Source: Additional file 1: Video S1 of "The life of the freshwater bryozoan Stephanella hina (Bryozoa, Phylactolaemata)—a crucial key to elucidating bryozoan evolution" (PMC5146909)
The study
The authors collect colonies of the freshwater bryozoan Stephanella hina, mainly on wood, from ponds in and near Tsukuba, Japan, and film them alive in the laboratory to document colony form and behaviour.

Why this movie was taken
It is part of the basic description of the living colony. Several individuals (zooids) are in view with their tentacle crowns (lophophores, used for filter-feeding) extended into the water, and are manipulated with a needle. Each zooid is a slender tube carrying the gut and lophophore, surrounded by a secreted outer covering, the ectocyst, which is transparent and seen mainly by particles stuck to it. Nothing is stained or labelled; colours are natural, and the gut often looks blue-green. Single view, filmed with a Nikon J1 camera on a Nikon SMZ 1500 stereomicroscope. Frame interval and scale are not given; many frames are repeats.

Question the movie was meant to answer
How do the zooids and their ectocyst behave when touched, and what mechanical role does the ectocyst play?

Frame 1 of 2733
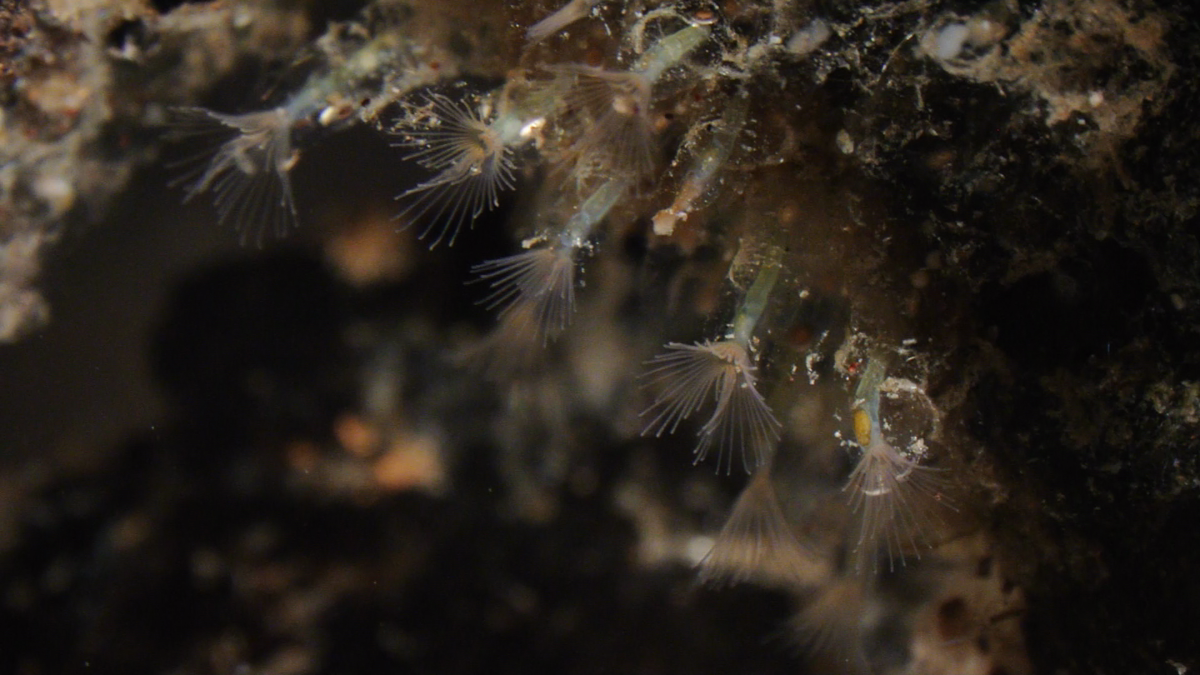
The colony is at rest and feeding: about eight zooids hang from the wood with their lophophores fanned into open water, and no needle is in view yet. In phylactolaemates generally, cilia on the tentacles draw water through the crown and carry particles to the mouth at its base. Food then passes into a U-shaped gut, visible here through the transparent body wall as a blue-green column in each tube. The yellow body beside the gut of the lowest sharply focused zooid is probably packed gut contents or a faecal pellet.

From other phylactolaemates, body-wall muscles squeeze the fluid-filled coelom to push the crown out, while retractor muscles anchored deep in the body wall haul it back in quickly. Here the widely splayed tentacles indicate undisturbed, everted animals. One zooid among them shows a blunt tip without a fan and may be withdrawn, though one frame cannot settle that.

The ectocyst itself is nearly invisible, but grains scattered around the stalks, some standing clear of the body in a loose arc, mark where it probably lies. The needle will test whether touch triggers retraction, whether neighbours respond, and whether this secreted covering supports the slender tubes or merely surrounds them.

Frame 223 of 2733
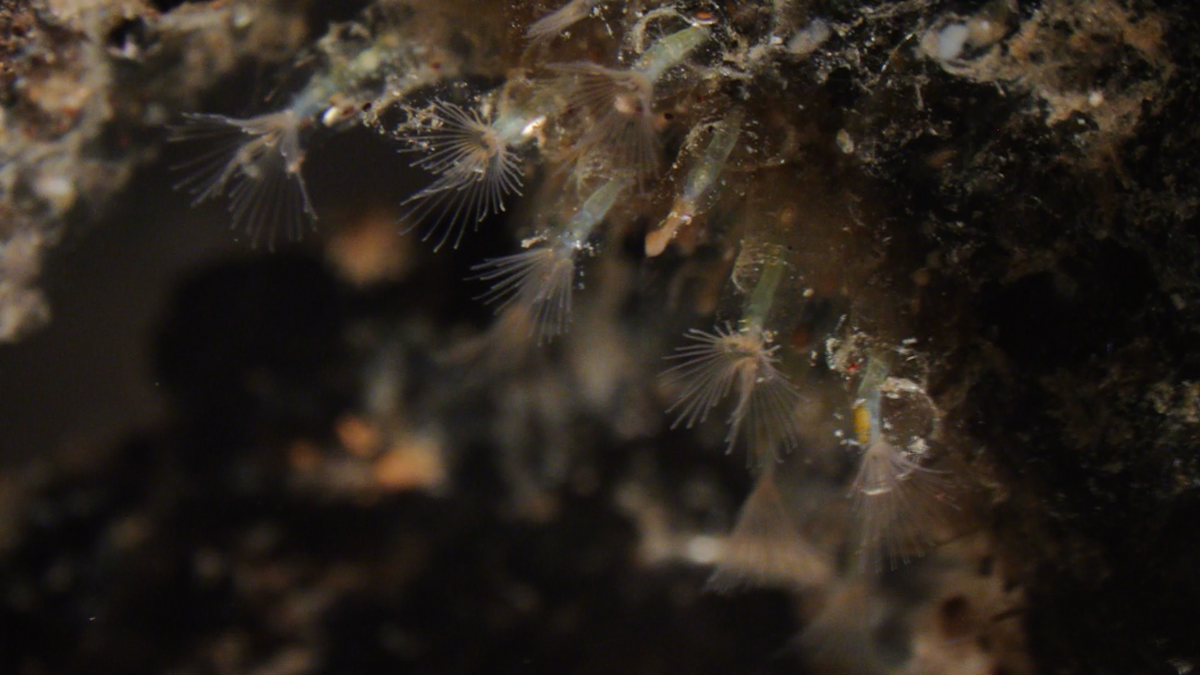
The blunt-tipped zooid is slowly stretching its distal end. Its pale tip advances gradually beyond the grains at its sleeve end and lengthens into a narrow club, while the blue-green gut behind it appears to move the same way. Slow advance fits coelomic fluid being squeezed forward by body-wall muscle while the retractors relax. Its gut already lies near the sleeve end, much as in its feeding neighbours, so my earlier guess that it was withdrawn looks doubtful; it is probably largely everted, with a crown that is bundled, short or damaged, since no fan has opened.

The central zooid stays everted but slowly swings its stalk and crown toward the neighbour with the yellow body, turning the lophophore to show more of its spread tentacles. Uneven contraction of the body wall could bend the stalk this way, although water flow may contribute. The grain-marked lines around the yellow-bodied neighbour hardly move, so this is the animal bending, not the wood shifting.

The other crowns remain open and no needle is visible, so these are movements of an untouched colony.

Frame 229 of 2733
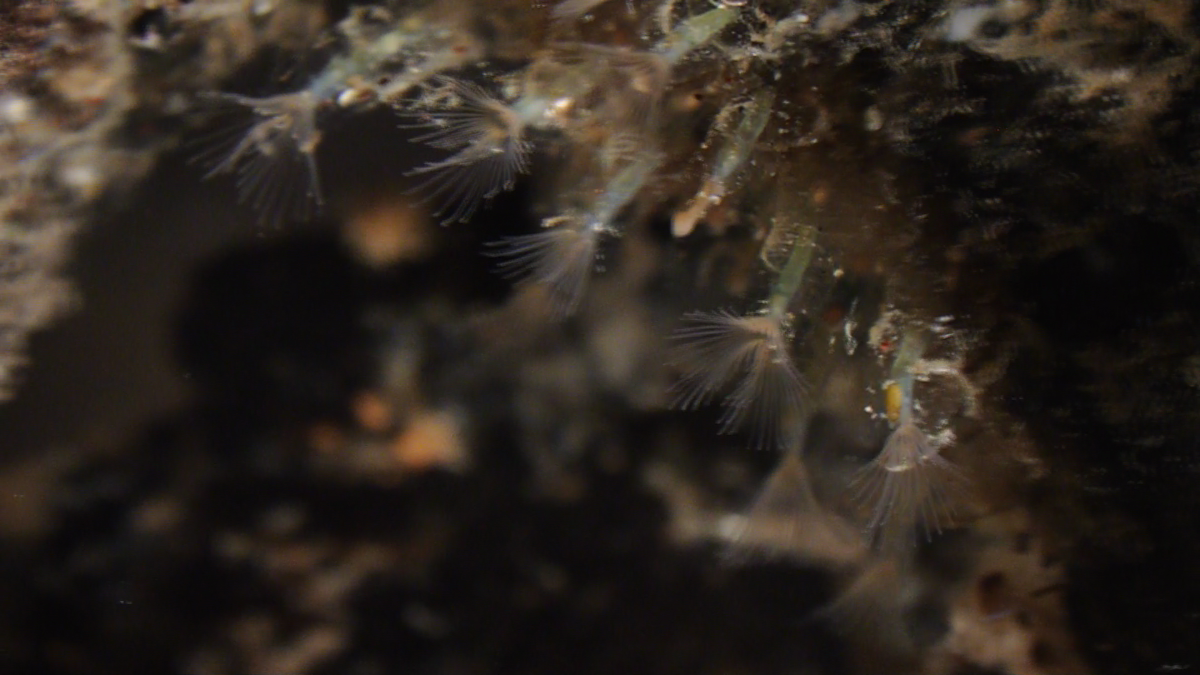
The colony is being jolted, yet its zooids stay everted: wood, ectocyst grains, crowns and even the out-of-focus background shift together with brief motion blur, and no open crown closes or pulls back. The displacement reaches roughly a third of a crown's width, so the whole specimen or the view has been knocked, not single animals. Most of the central zooid's displacement is this shared shift; on top of it, its crown turns briefly more face-on and then more side-on, while its yellow-bodied neighbour's crown swings and then hangs straighter. Flexible, fluid-filled stalks bending in moving water would explain this. The slower turn of the central crown before the jolt happened over still wood, so it remains a candidate for active bending. The disturbance apparently stays below the threshold for retraction.

The grain-marked lines beside the yellow-bodied zooid keep their shape while the crown sways past them, again suggesting a loose covering. The thin strip of grains between the two zooids, visible since the start, stands apart again after lying against the neighbour's grains; it is probably a compliant, attached piece of ectocyst. The blunt-tipped zooid shows no clear further advance and its fan is unopened. No needle is visible, so what caused the jolt is unknown.

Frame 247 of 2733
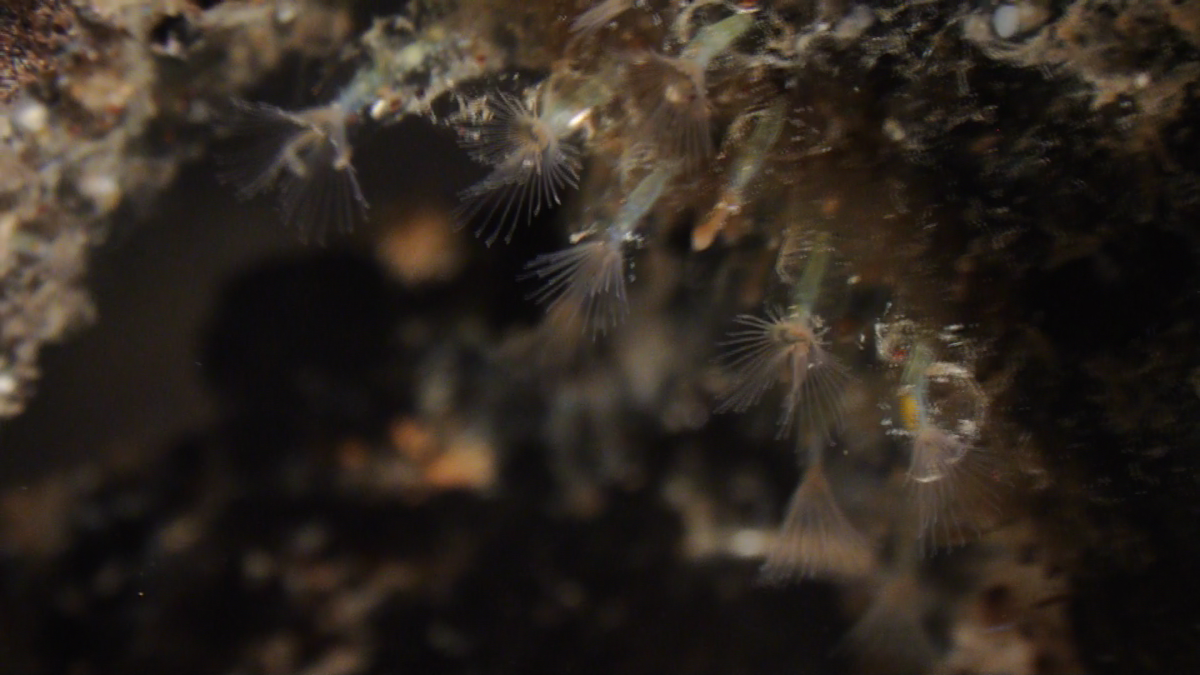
The zooids are being carried to and fro with their wood rather than retracting from it. Wood, crowns and the blurred background shift together, and on top of this several crowns swing in near unison, turning toward face-on, back to side-on and toward face-on again. Such shared motion favours passive drag on flexible stalks over active bending, but it cannot by itself tell water flow from rocking wood, and some change of viewing angle is likely. Each fan stays spread, so the retractor muscles are evidently not being triggered, and feeding could probably continue.

The ectocyst beside the yellow-bodied zooid moves with the wood as one piece. Its grains outline an almost complete ring throughout; motion blur briefly hides part of it, but there is no sign that it opens or closes. It is therefore probably a wide, thin sleeve seen partly end-on, rather than a fold flexing with each swing. The grain strip beside it shifts and returns, so it is more likely attached than loose debris.

The blunt-tipped zooid remains unopened, and no needle is visible.

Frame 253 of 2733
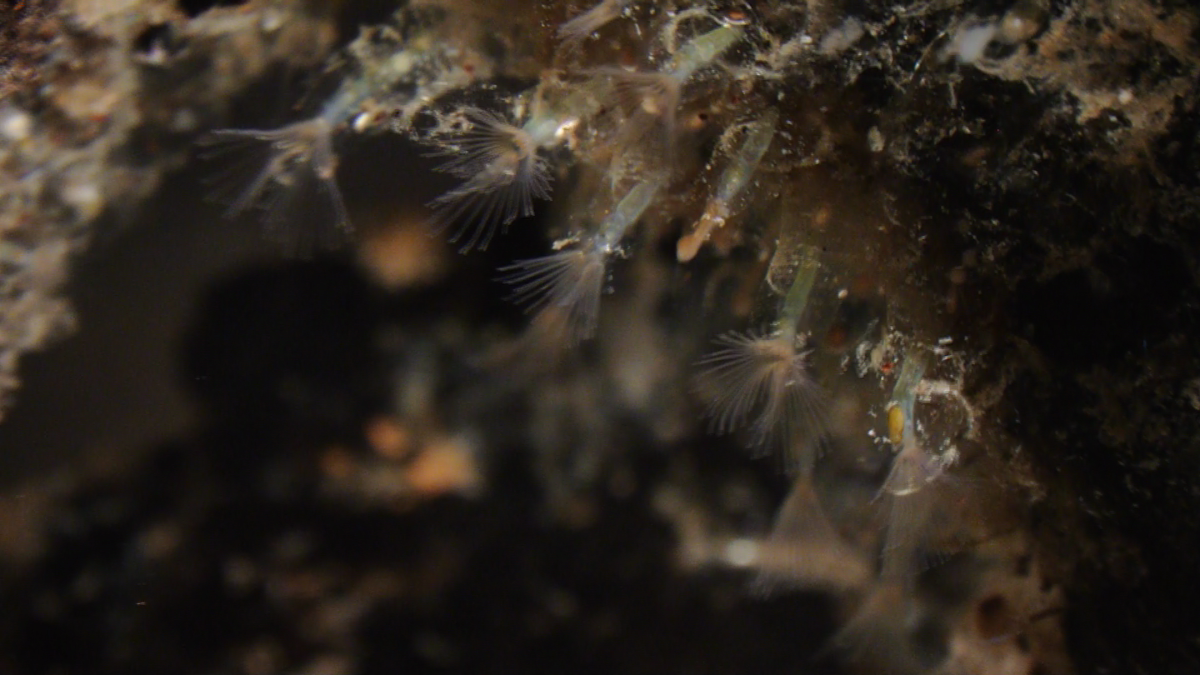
The colony is still being rocked, and its zooids respond by bending rather than withdrawing. Wood, stalks and out-of-focus background shift together, so most of the displacement belongs to the whole specimen or the view. On top of that, the central zooid's stalk leans a little further and its crown turns more side-on, as does the crown of the zooid beside the blunt-tipped one. Drag from the surrounding water on soft, fluid-filled stalks probably explains this.

Beside the yellow-bodied zooid, the grain-marked ring keeps its outline and shifts with the wood, consistent with a thin ectocyst sleeve fixed near the base. It does not tell us whether the sleeve bears load.

The blunt-tipped zooid's gut is clearer, but its crown remains closed. No needle is visible, so the touch response is still untested.

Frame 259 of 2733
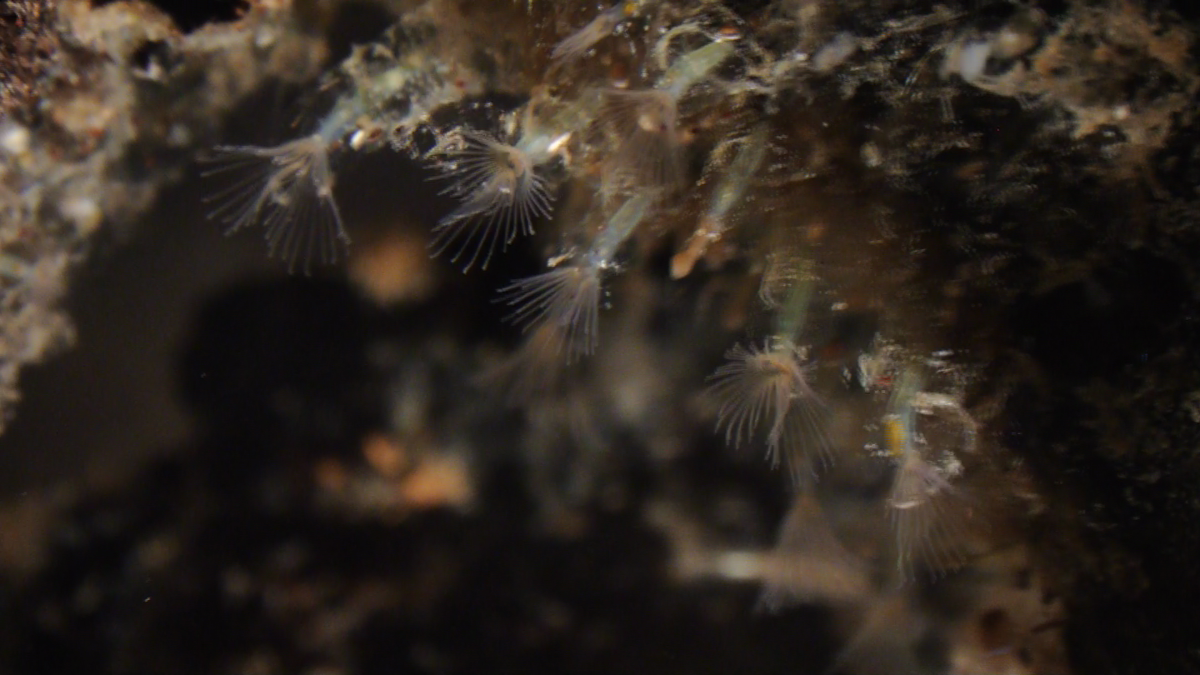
The wood is now carrying the zooid bases sideways through the water while the crowns lag behind. The substrate, lower stalks and ectocyst grains around the central and yellow-bodied zooids smear sideways, and the blurred background shifts with them, yet the central zooid's tentacles stay nearly sharp and its crown travels only about two thirds as far. Drag on the broad tentacle fan probably holds it back while the soft stalk lets the base move. This favours a moving specimen or dish over water flowing past a still colony, at least for this jolt.

The yellow-bodied zooid's crown swings into clearer view, its tentacles hanging spread below the stalk, and the central crown narrows as it turns. No open lophophore retracts, so the jolt still does not trigger withdrawal. The ectocyst grains smear along with the wood and lower tubes, consistent with the covering being attached at the base, but its support role remains untested. The blunt-tipped zooid shifts slightly with its neighbours and stays closed; no needle is visible.

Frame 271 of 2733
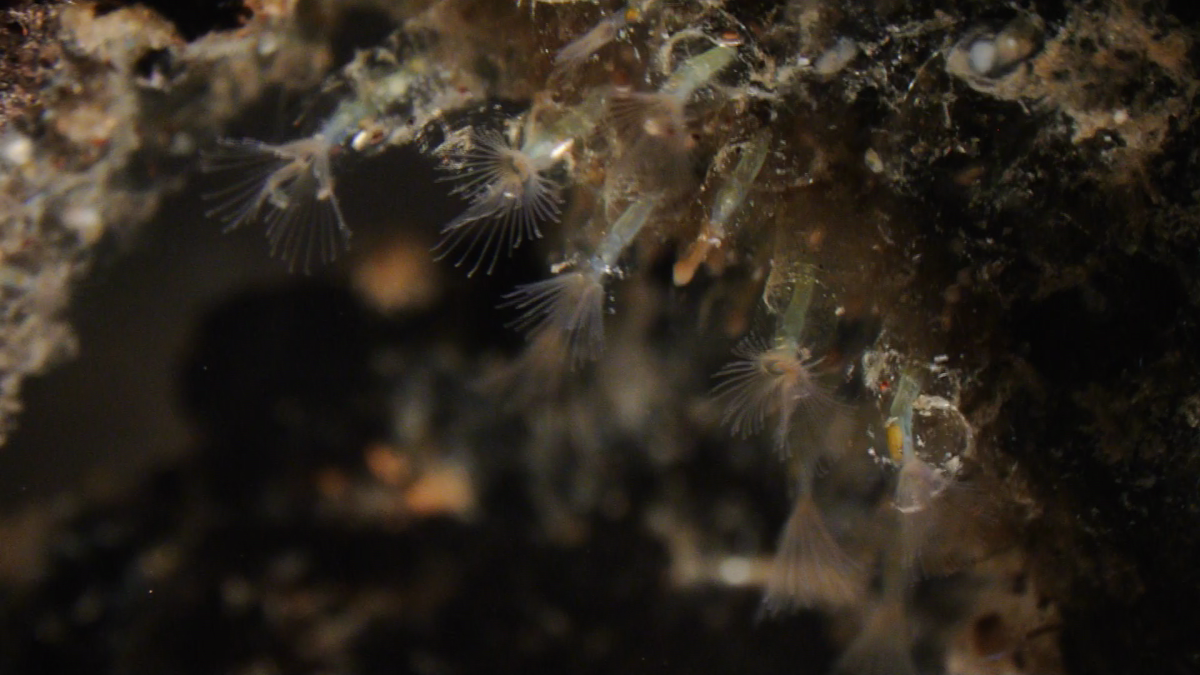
The rocking continues, and the zooids ride it without withdrawing. The wood and lower stalks swing out and back, smeared while moving and sharp at the turning point, then start over. The central crown hangs broad during the motion and looks more compact as its base stops, as expected if a soft, water-loaded stalk is pulled and relaxes on each swing. The yellow-bodied zooid's tentacles fade as its crown swings out of focus; its pale base still projects below the gut, so this is probably turning rather than retraction.

The smear is strongest on this side of the colony, and the far end of the wood travels a different distance, so the motion includes some tilting or turning of the specimen and is not a simple sideways shift.

The grain-marked ectocyst beside the yellow body again shows as a nearly complete ring whenever it is sharp, supporting a thin sleeve attached to the base. The blunt-tipped zooid remains unopened, and no needle is visible.

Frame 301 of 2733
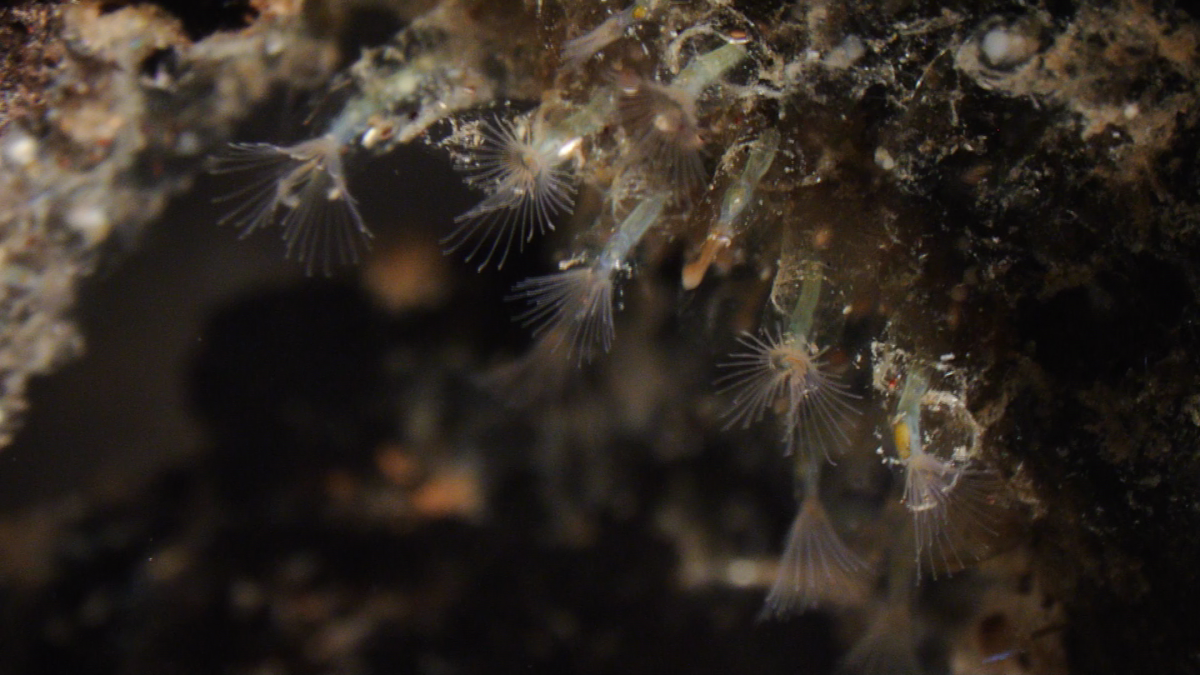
The rocking goes on: the central zooid's crown keeps swinging between a face-on fan and a tilted, side-on one, several times and ending face-on. The repeated return to similar poses suggests a soft stalk passively driven to and fro, with no sign of fatigue or withdrawal. The outermost zooid's crown also swings from side to side, farther than the wood it hangs from, so stalk bending is not confined to the central and yellow-bodied zooids; there it shows as displacement, here mainly as turning.

The yellow-bodied zooid's tentacles are again distinct and spread below its gut, which supports turning or defocus over retraction. Repeated movement therefore still leaves its retractors untriggered. Beside it, the grain-marked ectocyst remains ring-like with only small changes, consistent with an attached, compliant sleeve.

The blunt-tipped zooid moves with its neighbours but neither advances clearly nor opens. No needle is visible, so the response to direct touch is still untested.

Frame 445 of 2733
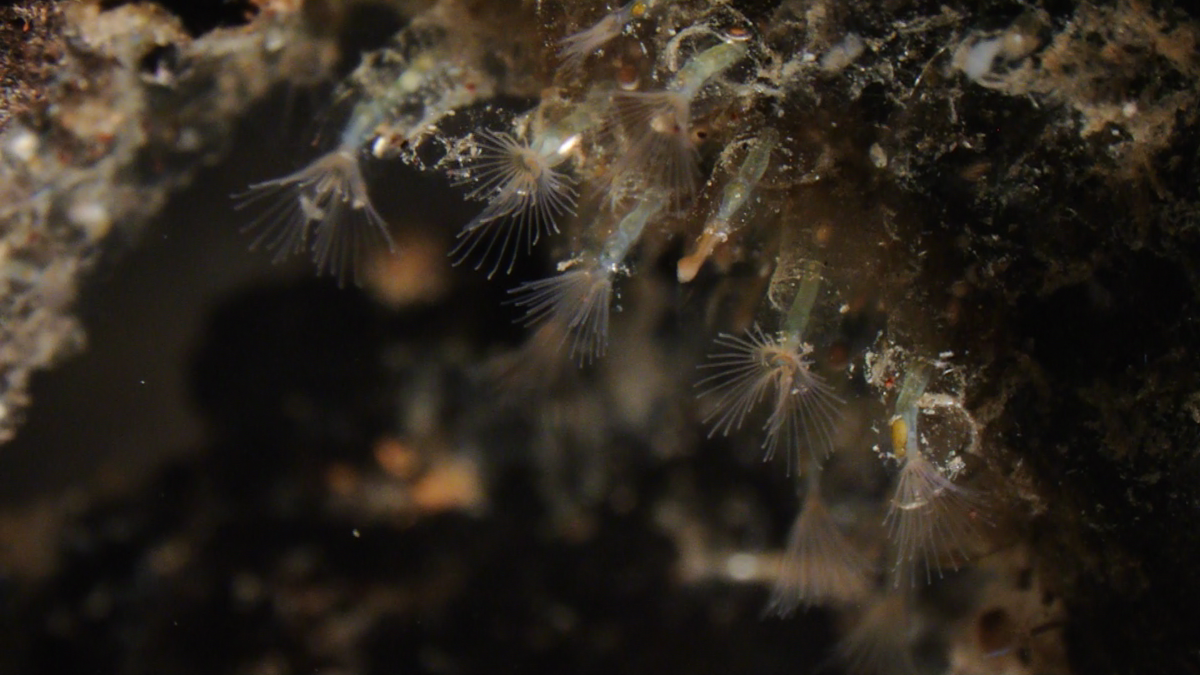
The zooids keep their crowns everted through continued but weakening rocking, so none has yet met a stimulus strong enough to trigger its retractor muscles. The central crown still alternates between face-on and tilted, as a soft stalk driven passively would.

The zooid at the outer end of the wood behaves a little differently: its stalk gradually comes to hang straighter, carrying its crown toward the next zooid, and it ends furthest over. Each swing still shows on top of this drift, but the wood itself returns to nearly the same place, so the lean belongs to the animal. Slow body-wall bending could add to the passive sway here, but the rocking makes that uncertain.

Between that zooid and its neighbour, a grain-marked mesh opens into a loop, closes up and opens again. If it is ectocyst, as seems likely, this part of the covering is compliant.

The blunt-tipped zooid now looks narrower behind its tip but has no fan. Its failure to open, with its gut already near the sleeve end, makes short, damaged or missing tentacles more likely than an eversion still in progress. No needle is visible.

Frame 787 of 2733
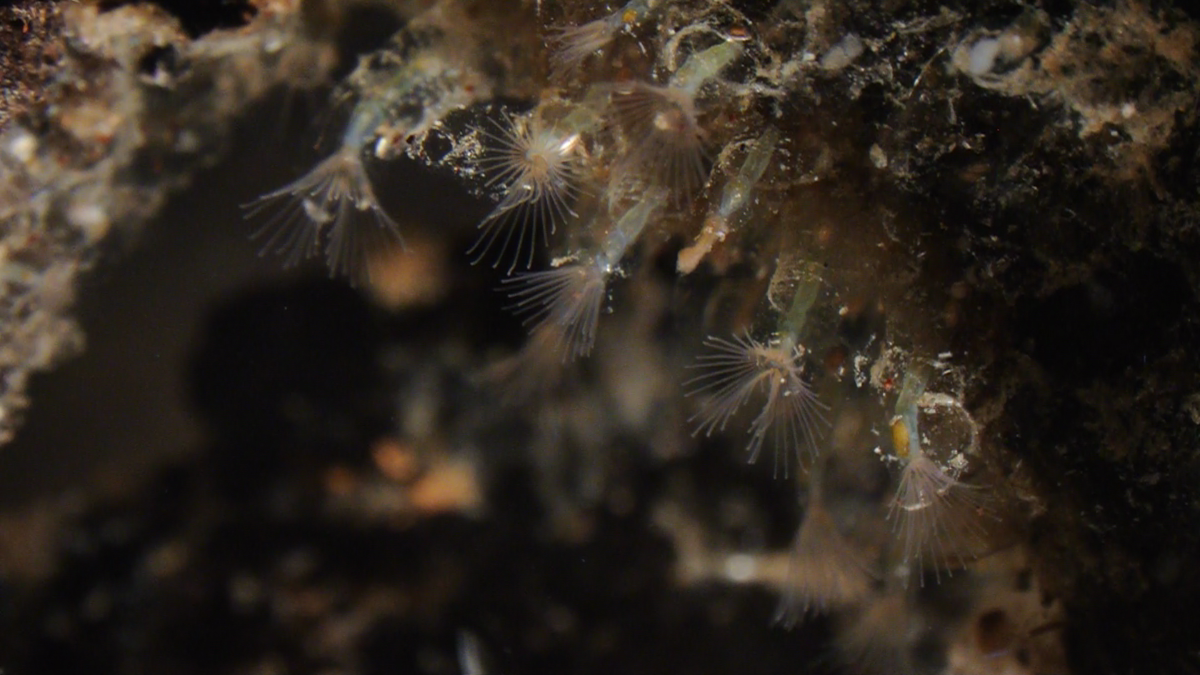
The colony is now resting and feeding in still water, so the small posture changes are more likely to be the zooids' own than during the rocking. The wood and ectocyst grains hold nearly fixed positions, while the central zooid's crown slowly tilts until its tentacles hang in two groups. These are probably the two arms of the lophophore, which in this species is horseshoe-shaped with rather short arms (PMC7654017). Slight uneven contraction of the body wall or lophophore muscles could do this, though weak currents remain possible.

The blunt-tipped zooid gradually shortens and thickens at its tip, drawing it back slightly toward the wood and undoing much of its earlier extension. This slow contraction shows living, contractile tissue, and a tip that lengthens and shortens without opening is not a steady eversion. Whether its tentacles are bundled, short or missing is still unclear.

The grain-marked ring beside the yellow-bodied zooid stays open without being pushed, so it holds a resting shape. A pale, blurred object, probably the needle, has just appeared in open water well away from the crowns; no zooid has responded.

